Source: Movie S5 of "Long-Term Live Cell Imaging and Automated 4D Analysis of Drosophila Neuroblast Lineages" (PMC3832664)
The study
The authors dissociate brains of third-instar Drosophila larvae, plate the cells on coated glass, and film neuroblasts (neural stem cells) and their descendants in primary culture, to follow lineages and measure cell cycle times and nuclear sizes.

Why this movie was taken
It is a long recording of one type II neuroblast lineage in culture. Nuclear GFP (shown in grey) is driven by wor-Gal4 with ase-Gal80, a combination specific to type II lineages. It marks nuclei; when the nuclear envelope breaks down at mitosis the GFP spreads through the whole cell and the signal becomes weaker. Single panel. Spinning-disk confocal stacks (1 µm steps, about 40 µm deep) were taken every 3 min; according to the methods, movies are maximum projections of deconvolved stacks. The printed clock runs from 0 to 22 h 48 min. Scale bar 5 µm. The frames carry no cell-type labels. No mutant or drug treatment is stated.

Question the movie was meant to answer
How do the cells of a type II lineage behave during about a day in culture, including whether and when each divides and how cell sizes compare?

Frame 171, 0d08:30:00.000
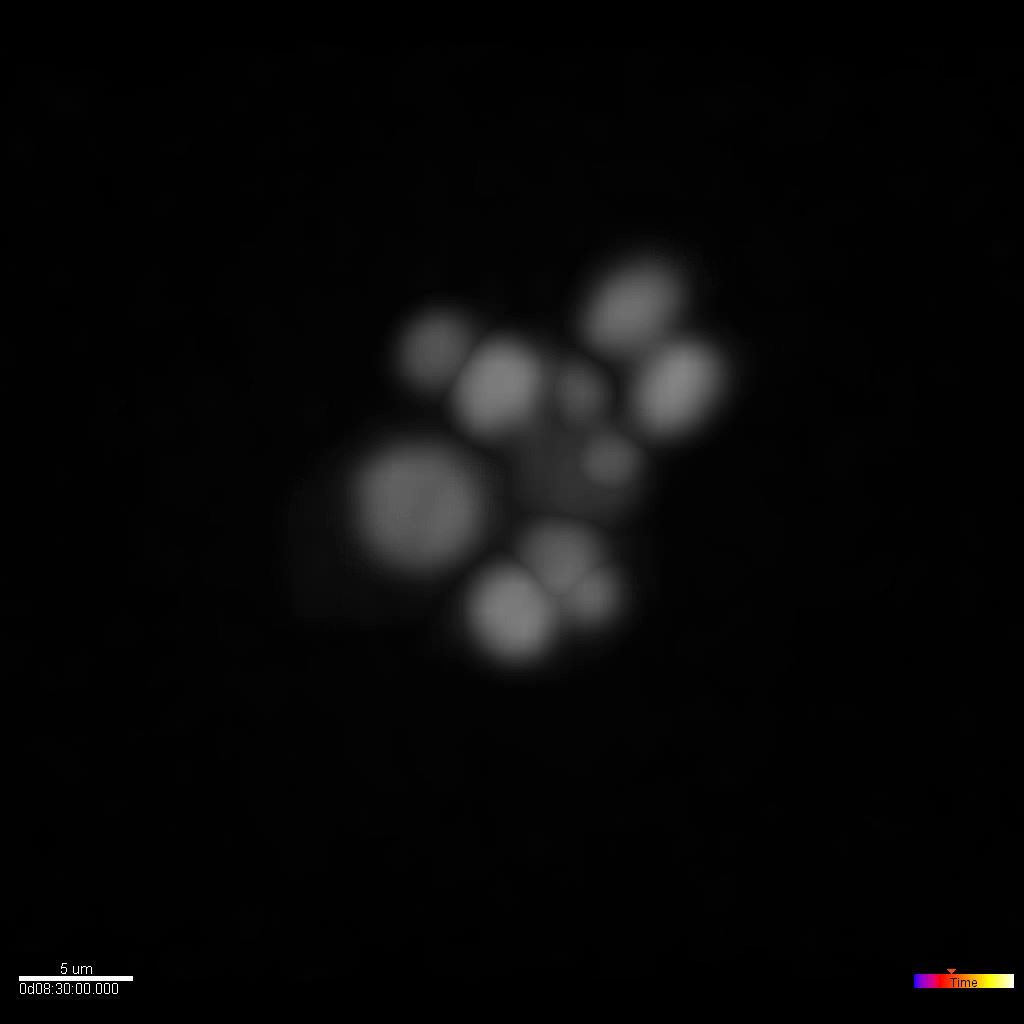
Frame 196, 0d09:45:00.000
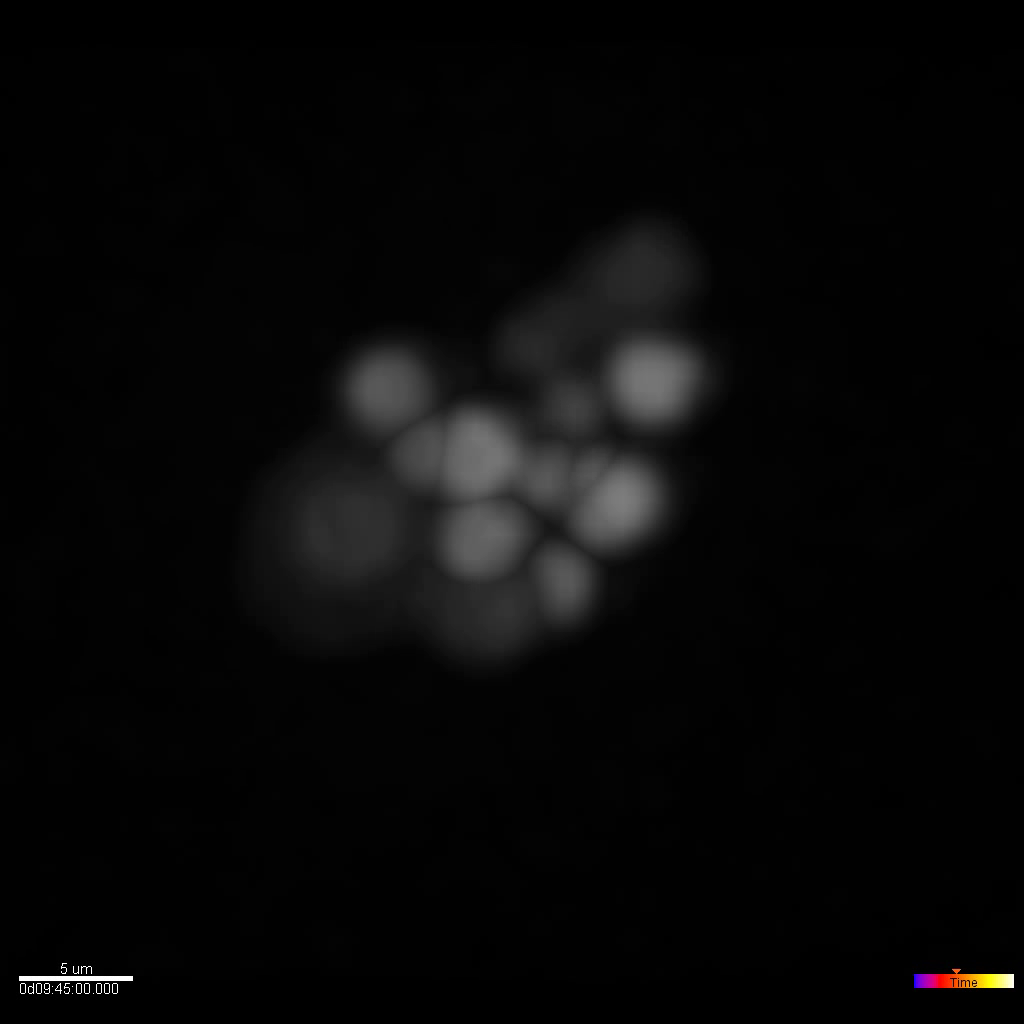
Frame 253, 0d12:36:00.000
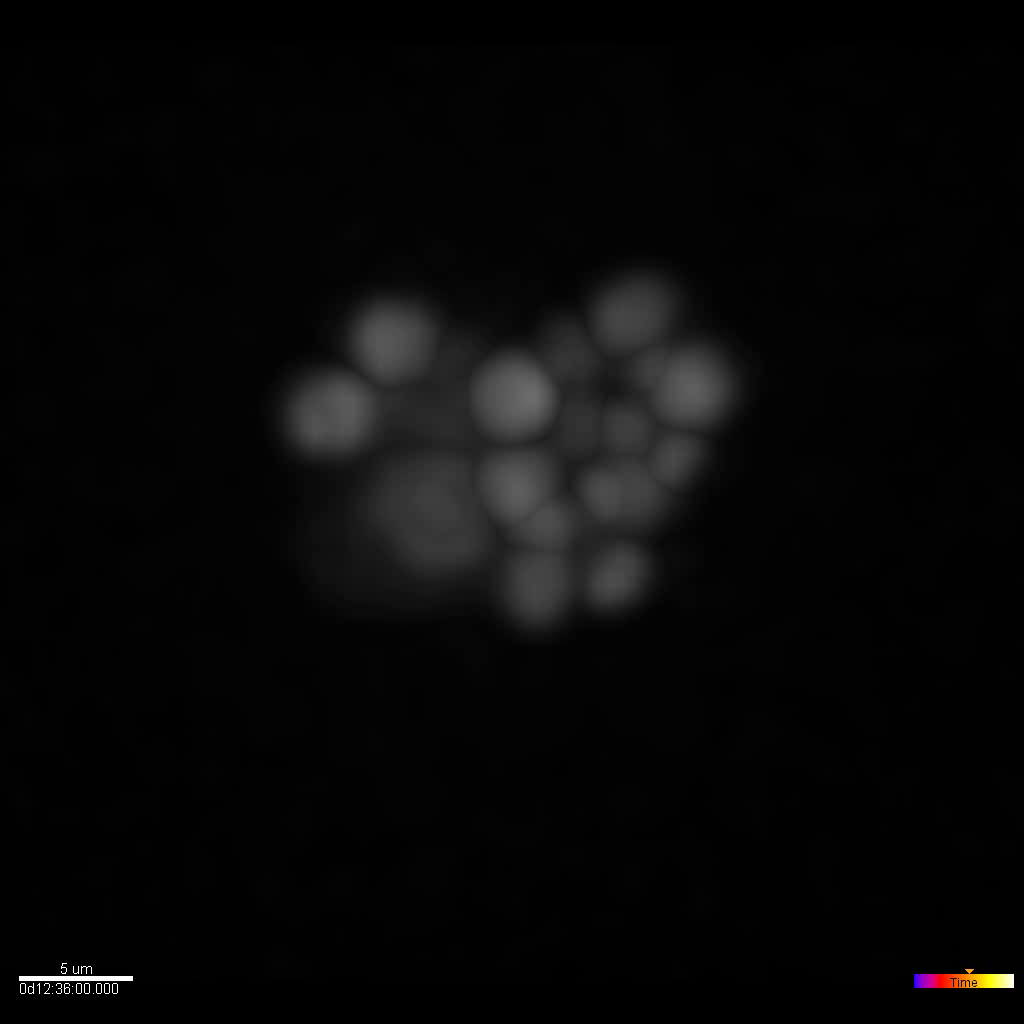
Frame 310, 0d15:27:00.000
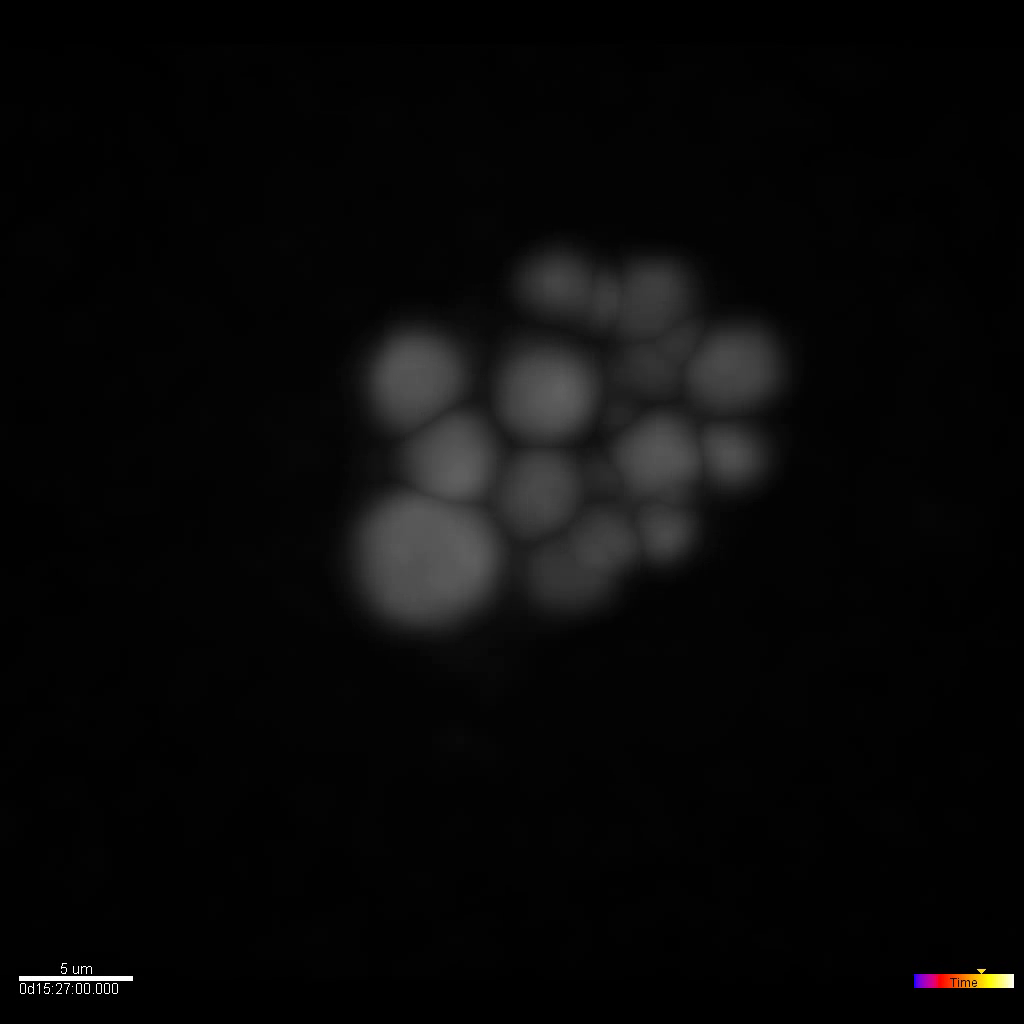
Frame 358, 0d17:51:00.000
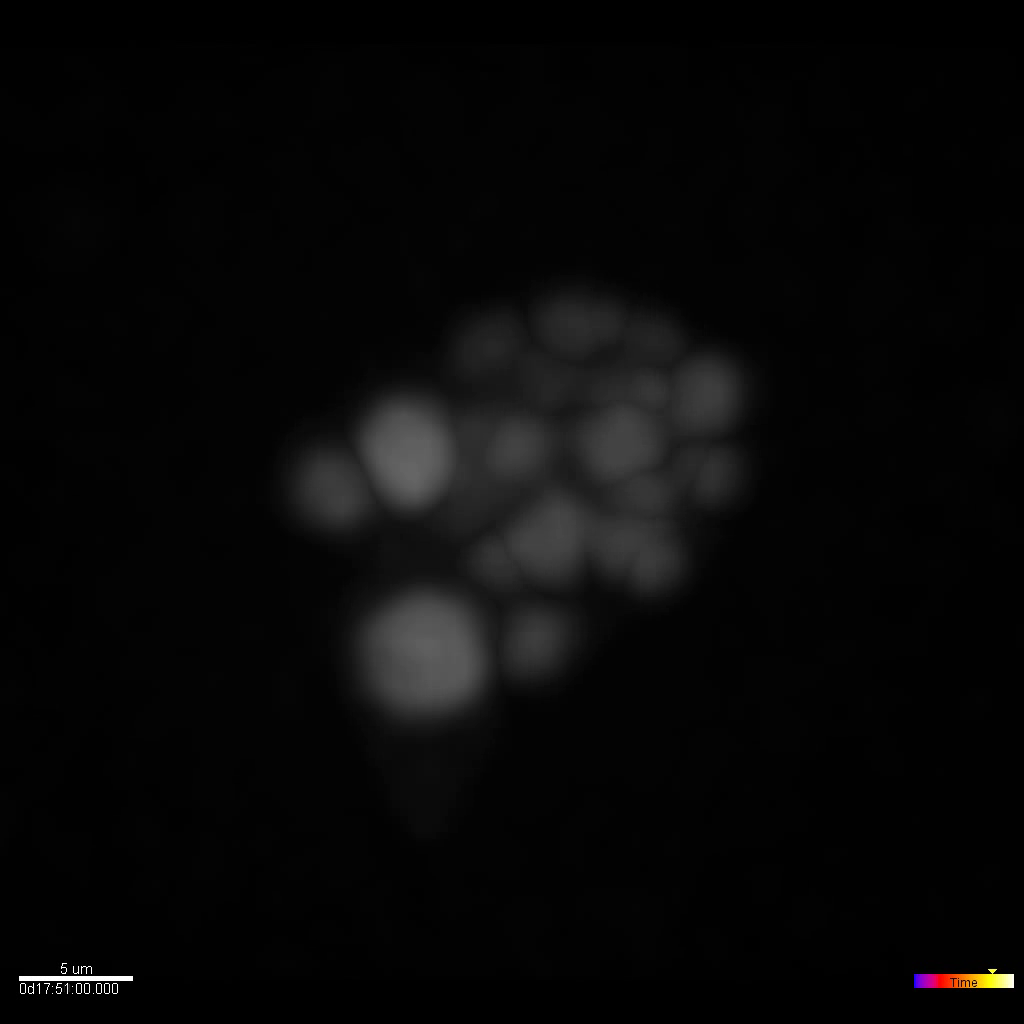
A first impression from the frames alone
Burst of mitoses after a quiet gap: the neuroblast and at least four smaller cells enter mitosis within about an hour. Seen: between about 12:30 and 15:48 the notes record only one tentative small-cell mitosis (near 14:39). Then the probable older neighbour (15:48), a small far-side cell (15:51), the neuroblast (15:57) and two far-side progenitors (about 16:21 and 16:42) go diffuse in quick succession. Earlier divisions also bunch: first daughter and older neighbour at about 6:50 and 7:03, then again near 9:30 and 9:42 around the neuroblast's 9:15 breakdown. Inference: cells of different type and age share a permissive cue for mitotic entry. It could be a change in temperature, medium or light, or coupling by contact or mechanics. Independent cell-autonomous timers do not predict this. Five events could still cluster by chance, and the gap may be exaggerated by crowding.

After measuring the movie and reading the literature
Late division burst fits a general culture slowdown
After about eight to ten hours in the dish a fly neural stem cell and the daughter cells that could be followed divide two to five times more slowly, so daughters that were already dividing close together pause and later divide close together again, and no new signal is needed to explain it.

The first reader saw a quiet period and then a bunch of divisions in a cultured type II lineage and proposed a shared cue permitting mitosis. What cannot be tested comes first: there are no temperature or light records, no other movie reaches past 15 h, and the projection can hide small dividing cells.

The observation holds. Between about 12:51 and 15:45 no clear nuclear breakdown appears, apart from one doubtful patch near 14:40. Then five cells break down in 57 minutes: the bottom INP, a small edge cell, the neuroblast, the top INP and the right INP. A sixth follows at 17:15, while another INP does not join.

Following cells back changes the meaning. The top, bottom and right INPs had already divided close together twice, at 6:48-7:30 and at 9:30-10:00. The authors' 3D annotation of what is probably this lineage gives all eight of these early small-cell events. Their interval then rose from 2.5-2.7 h to 6.0-6.8 h in 3 of 3, as the neuroblast went from 1.3-1.55 to 2.0 and 4.7 h. INP age alone does not explain it: the same first-to-second interval lasted about 3.8 h in an INP starting at 8:24 and 7.25 h in one starting at 10:00. The gap is thus mainly the cycles getting longer, and the burst is the next round of INPs that were already close in phase, with the neuroblast among them.

A trigger is not required, though it is not excluded. Independent timers give four of five breakdowns within an hour in 56% of simulations at 10% cycle spread, but in only 7-11% at 25-30%. The observed INP spread was 7%, from few cells and with means fitted to them. At the early division rate the gap would be very unlikely (0.002); at the rate just before it, 0.13.

Neuroblast slowing recurs in 3 of 4 other lineages: S2, S3 and, earlier, S4. S1 does not show it clearly: its neuroblast was slow from the start. The slowing is therefore common in these cultures but not universal, and its onset varies from about 6 to 10 h, which argues against one fixed clock time. The cause is untested; a very slow last neuroblast mitosis would fit stress or light.

The paper notes variable late neuroblast cycles and discards data after 10 h; it does not describe INP slowing or the burst. Declining mitosis after 7-12 h is known in cultured fly discs, and similar cycle lengths within a generation are known elsewhere. This is a largely ordinary case.

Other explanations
1. Discrete permissive cue near 15:45: about 9%. For: NB, INPs and a small cell break down in 57 min; at 25-30% cycle spread independent timers do this in only 7-11% of runs, and a Poisson test at the early rate gives 0.002 for the gap. Against: that early rate ignores the slowdown (0.13 at the rate just before the gap); breakdowns spread over 1.5 h; RL does not take part; the next NB interval is 5.1 h.
2. Natural lengthening with INP age: about 5%. For: T, B and R lengthen in their later interval. Against: C and RL are long at the earlier generation; the NB slows too.
3. Contact or mechanical coupling: about 3%. Against: B, T and R sit on different sides. Not tested.
4. Gap made by crowding: about 3%. For: hidden small cells, dim patch at 294-303. Against: the NB and large outer INPs stay visibly nuclear.
Light damage is a possible cause of the slowdown, compatible with the best explanation. For: the last NB mitosis had a low nuclear signal for about 87 min. Against: authors say dose was limited; S1 shows no clear late slowing.

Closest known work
PMC3832664 (source, opened): same movie; reports late NB cycle variability; not the INP slowing or the bunching.
PMC5042436 (opened): nearest outside result; cultured fly wing and eye discs lose mitoses after about 7-12 h ex vivo. Same kind of decline and similar time; different tissue and medium, no stem cell lineages.
PMC7018508 (opened): cells of the same generation keep similar cycle lengths in human cancer and mouse ES cells. Same principle, other organisms.
PMC3379951 (opened): larval brain primary cultures keep 1.1-2.6% mitotic cells over six days, which speaks against a general arrest; no cycle times.
PMC10620154 (abstract in search only): light prolongs mitosis in human cells.
Left as new: only that NB and INPs of one lineage slowed together and the INPs remained close in phase.

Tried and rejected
Automatic nuclear linking (fragmented); per-frame nuclear counts to find hidden divisions (too noisy); automatic NB trace (missed most early S5 mitoses). Withdrawn after checking: 'every cell slows' (only counted cells can be claimed) and '2 of 2 other movies slow' (now 3 of 4, with S1 against).

